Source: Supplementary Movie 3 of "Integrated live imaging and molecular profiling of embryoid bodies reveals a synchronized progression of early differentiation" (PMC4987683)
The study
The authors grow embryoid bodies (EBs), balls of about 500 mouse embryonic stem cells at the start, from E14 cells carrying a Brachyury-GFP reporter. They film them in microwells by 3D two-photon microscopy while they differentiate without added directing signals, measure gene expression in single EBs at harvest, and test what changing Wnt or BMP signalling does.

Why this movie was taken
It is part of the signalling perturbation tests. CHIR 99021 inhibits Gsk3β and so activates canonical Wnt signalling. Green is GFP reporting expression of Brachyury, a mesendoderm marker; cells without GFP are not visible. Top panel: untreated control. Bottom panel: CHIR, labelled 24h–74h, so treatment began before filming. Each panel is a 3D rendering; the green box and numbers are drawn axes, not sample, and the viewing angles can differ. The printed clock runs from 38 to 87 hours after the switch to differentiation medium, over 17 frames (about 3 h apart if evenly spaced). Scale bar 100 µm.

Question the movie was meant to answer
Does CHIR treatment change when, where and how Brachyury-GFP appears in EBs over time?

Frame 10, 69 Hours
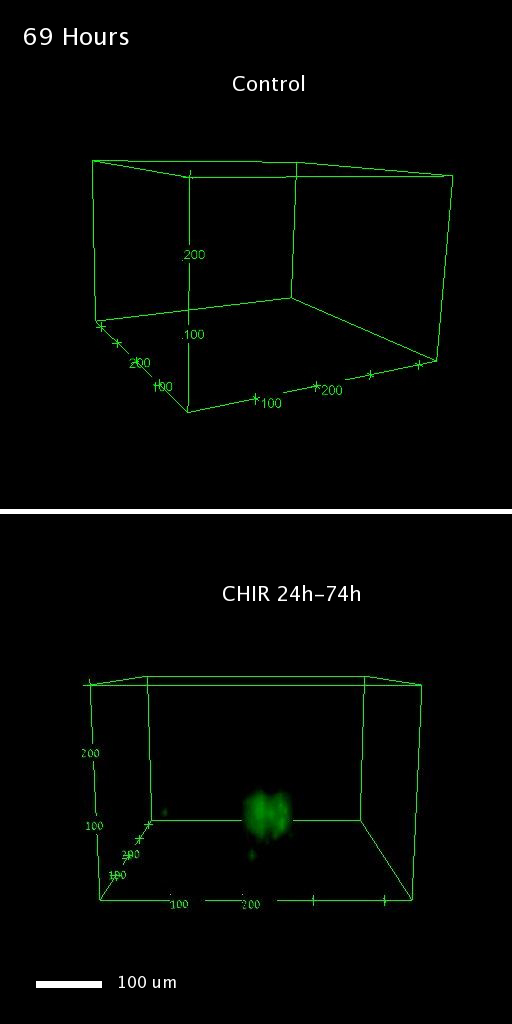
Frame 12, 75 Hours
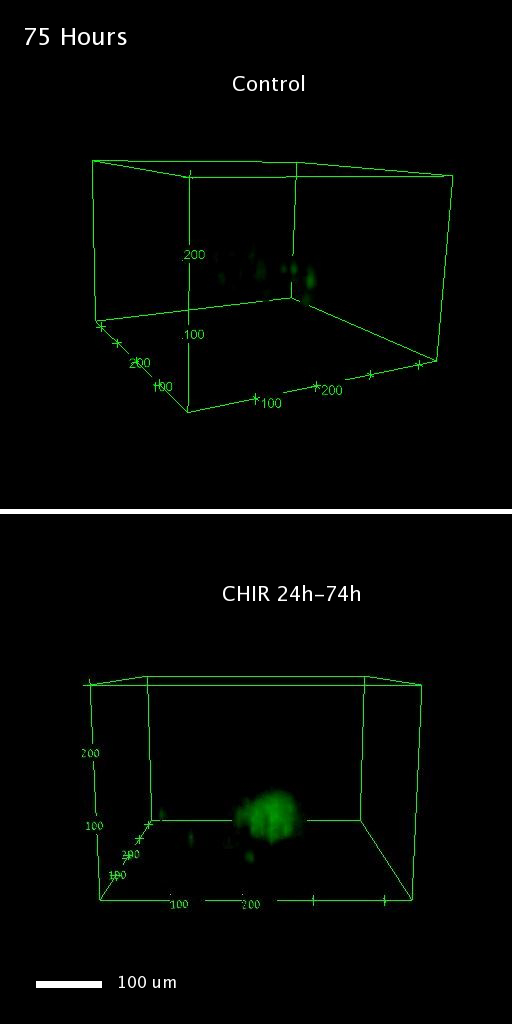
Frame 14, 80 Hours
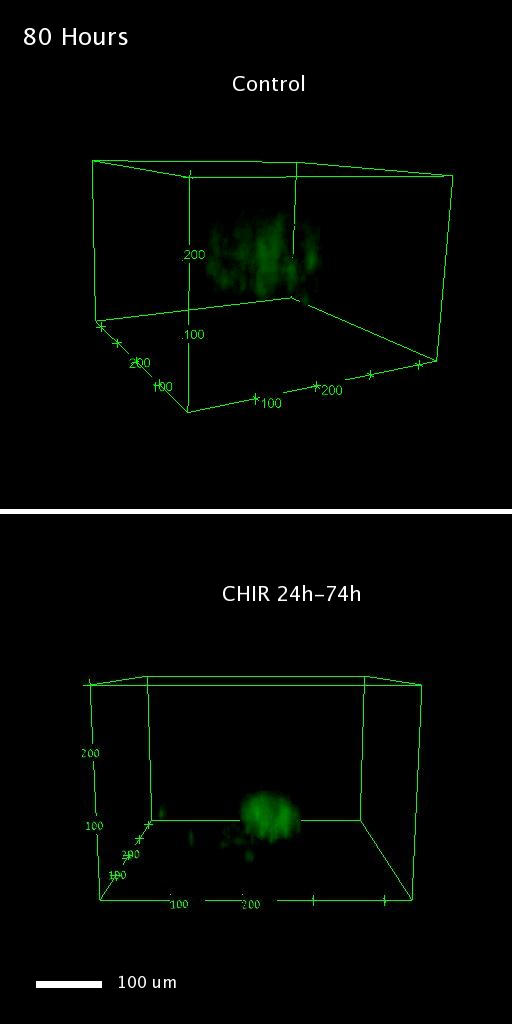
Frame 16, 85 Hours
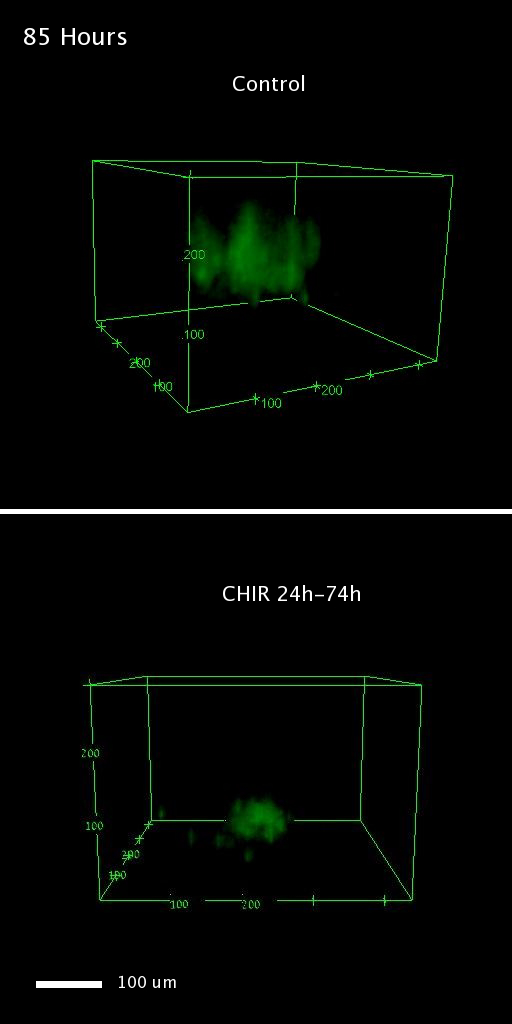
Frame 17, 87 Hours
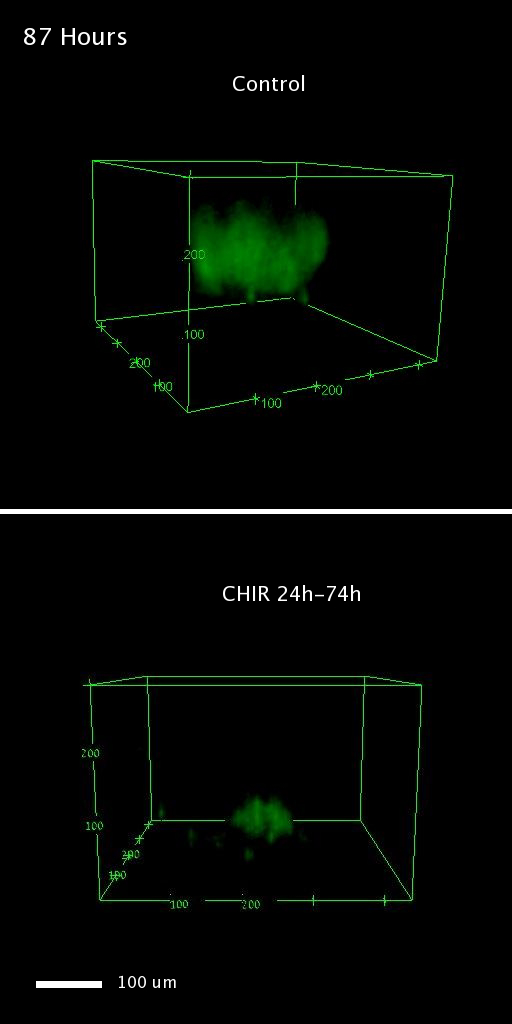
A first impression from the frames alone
The treated body shows no second, broad wave of Brachyury when control cells switch on. Seen: from 72 to 87 h the control goes from scattered spots to a near-continuous domain about 205 µm wide. The treated group stays about 80–100 µm across, and only weak separate spots appear around it. Known: CHIR stabilises β-catenin in any cell it reaches, and 500 founder cells should form a ball of at least roughly 100 µm. Inference: if the treated body has many silent cells, they neither responded early to CHIR nor joined the late self-driven programme. Early Wnt activation may have diverted them to another state, held them in pluripotency (CHIR supports self-renewal), or the early group may inhibit its neighbours, for example through secreted Dkk1, Lefty or Cerberus. The simplest alternative is that the treated body is small and nearly all of it is the visible group.

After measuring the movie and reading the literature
Treated body is probably small, not silent
In one drug-treated ball of cells there is no broad late burst of the Brachyury reporter; the authors' group data explain this by treated balls staying small and being lit about as fully as untreated ones, but this movie cannot show whether this ball also holds dark cells.

What cannot be tested comes first. The movie shows GFP only, in one treated and one control body, so dark cells in the treated body are neither shown nor excluded by it.

The observation is correct. The control's lit area grows from 777 to 11,312 px between 72 and 87 h, reaching about 212 µm in width. The treated group stays 50-67 px wide, peaks at 75 h and dims; separate spots hold only about 2-9% of its signal, and no dim halo appears at low threshold or high gain. The broad wave is normal: 7 of 7 untreated bodies in the other two movies show it.

The interpretation needs a large silent part around the visible group. The reader named the alternative, a small body nearly all lit, and the paper's group data favour it. The text says smaller bodies explain the low peak "despite the full volume occupancy". In Figure 4A the mean radius grows about 1.6-fold with CHIR and 3.6-fold without, with no overlap between roughly ten bodies each, while GFP points per radius cubed are similar. Radius came from phase contrast, so it does not depend on GFP. In Supplementary Figure 6, 2 of 2 CHIR bodies have GFP across most of the section at 75-93 h; one measures about 147 µm against about 231 µm for control. Figure 4A also plots the missing wave: the CHIR mean is flat after 75 h while control keeps rising. Oct4 is not raised by long CHIR, which speaks against retained pluripotency.

Several results go the other way. At 42 h scattered spots held about 42% of the main group's signal, and the group grew 2.9-fold in area by 75 h, so it was not all lit early or it grew. By the scale bar it would fill only a quarter to a third of the volume of the 147 µm CHIR body; if it lies at the back of the box, 70-88%. One view cannot decide. CHIR sections contain dark gaps, and equal occupancy is not complete occupancy, because control signal lies mainly in a shell. In flat culture CHIR alone lit only about 25% of cells. The treated group also brightened about 40% at 75 h, near CHIR removal; one body, one frame.

I therefore hold the small-body explanation at about 75% for this body. Seen: a narrow late signal here, and small bodies with control-like occupancy in the paper. Untested: this body's outline, why CHIR limits growth, loss of competence (described for Wnt3a and Mixl1) and secreted inhibitors. The finding is already plotted and explained in the source; a silent majority is not supported.

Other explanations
1. Large silent remainder in this body, held pluripotent or diverted: about 13%. For: GFP cannot show dark cells; the bar-scale size leaves room. Against: group size and occupancy; Oct4 is not raised by CHIR 24-76 in Supp. Fig. 8, against retained pluripotency; Otx2 and Eomes are low and Lmo2 high, read by the authors as accelerated progress, though whole-body averages cannot exclude a diverted subset.
2. Secreted inhibitors from the early group (Dkk1, Lefty, Cerberus): about 2%. No test found in the source. Dkk1 acts upstream of the step CHIR bypasses (established knowledge), so it is weak while CHIR is present.
3. Cells that already lost Brachyury add to late dimming: about 50% as a secondary part, not exclusive. For: 172k to 100k from 75 to 87 h. Against: bleaching or depth change not excluded; Fig. 4A mean is nearly flat.
4. Display artefact (rendering cuts dim signal): about 5%. Against: no halo at threshold 6 and no saturation.
5. Small starting drop in this body: about 5%. Its starting size is not shown; radius fold change is normalised, so this cannot explain the group.

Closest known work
PMC4987683 (source, opened): nearest; same result and explanation with group data. Nothing of substance is left as new; only a possible minority of dark cells is unaddressed.
PMC4171571 (opened): mouse ES cells in flat culture, CHIR alone brings a transient Bra::GFP peak forward to 48 h in about 25% of cells; differs in geometry and fraction, and shows that CHIR need not switch on every cell.
PMC2873409 (opened): Wnt3a induces Mixl1-GFP best at day 1.5-3, after which competence is lost; in-window factor increased EB size and viability, opposite to the CHIR size effect here.
PMC5702072 (opened): gastruloids with CHIR at 48-72 h polarise T/Bra; later, shorter pulse.
PMC4008422 (opened): low CHIR toxicity at 1-10 µM in mouse ES cells; here 10.7 µM; EB size not tested, and it gives no support for toxicity as the cause of small size.
PMC11607688 (abstract only).

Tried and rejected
Frame 1 as background for the treated panel: rejected, box rendered differently. Dim halo at threshold 6 and gain 4: not found. Shared gain change at 75 h: rejected, control did not brighten. The 75 h step as a second wave on CHIR removal: not claimed, 1 body and 1 frame. Fixing the filmed body's depth, and so its true size: not possible from one view. Back-calculating diameter from the occupancy index gave 156 µm CHIR and 211 µm control, but the index units are assumed, so not used as evidence. Literature search for EB growth arrest by early CHIR: nothing closer found.

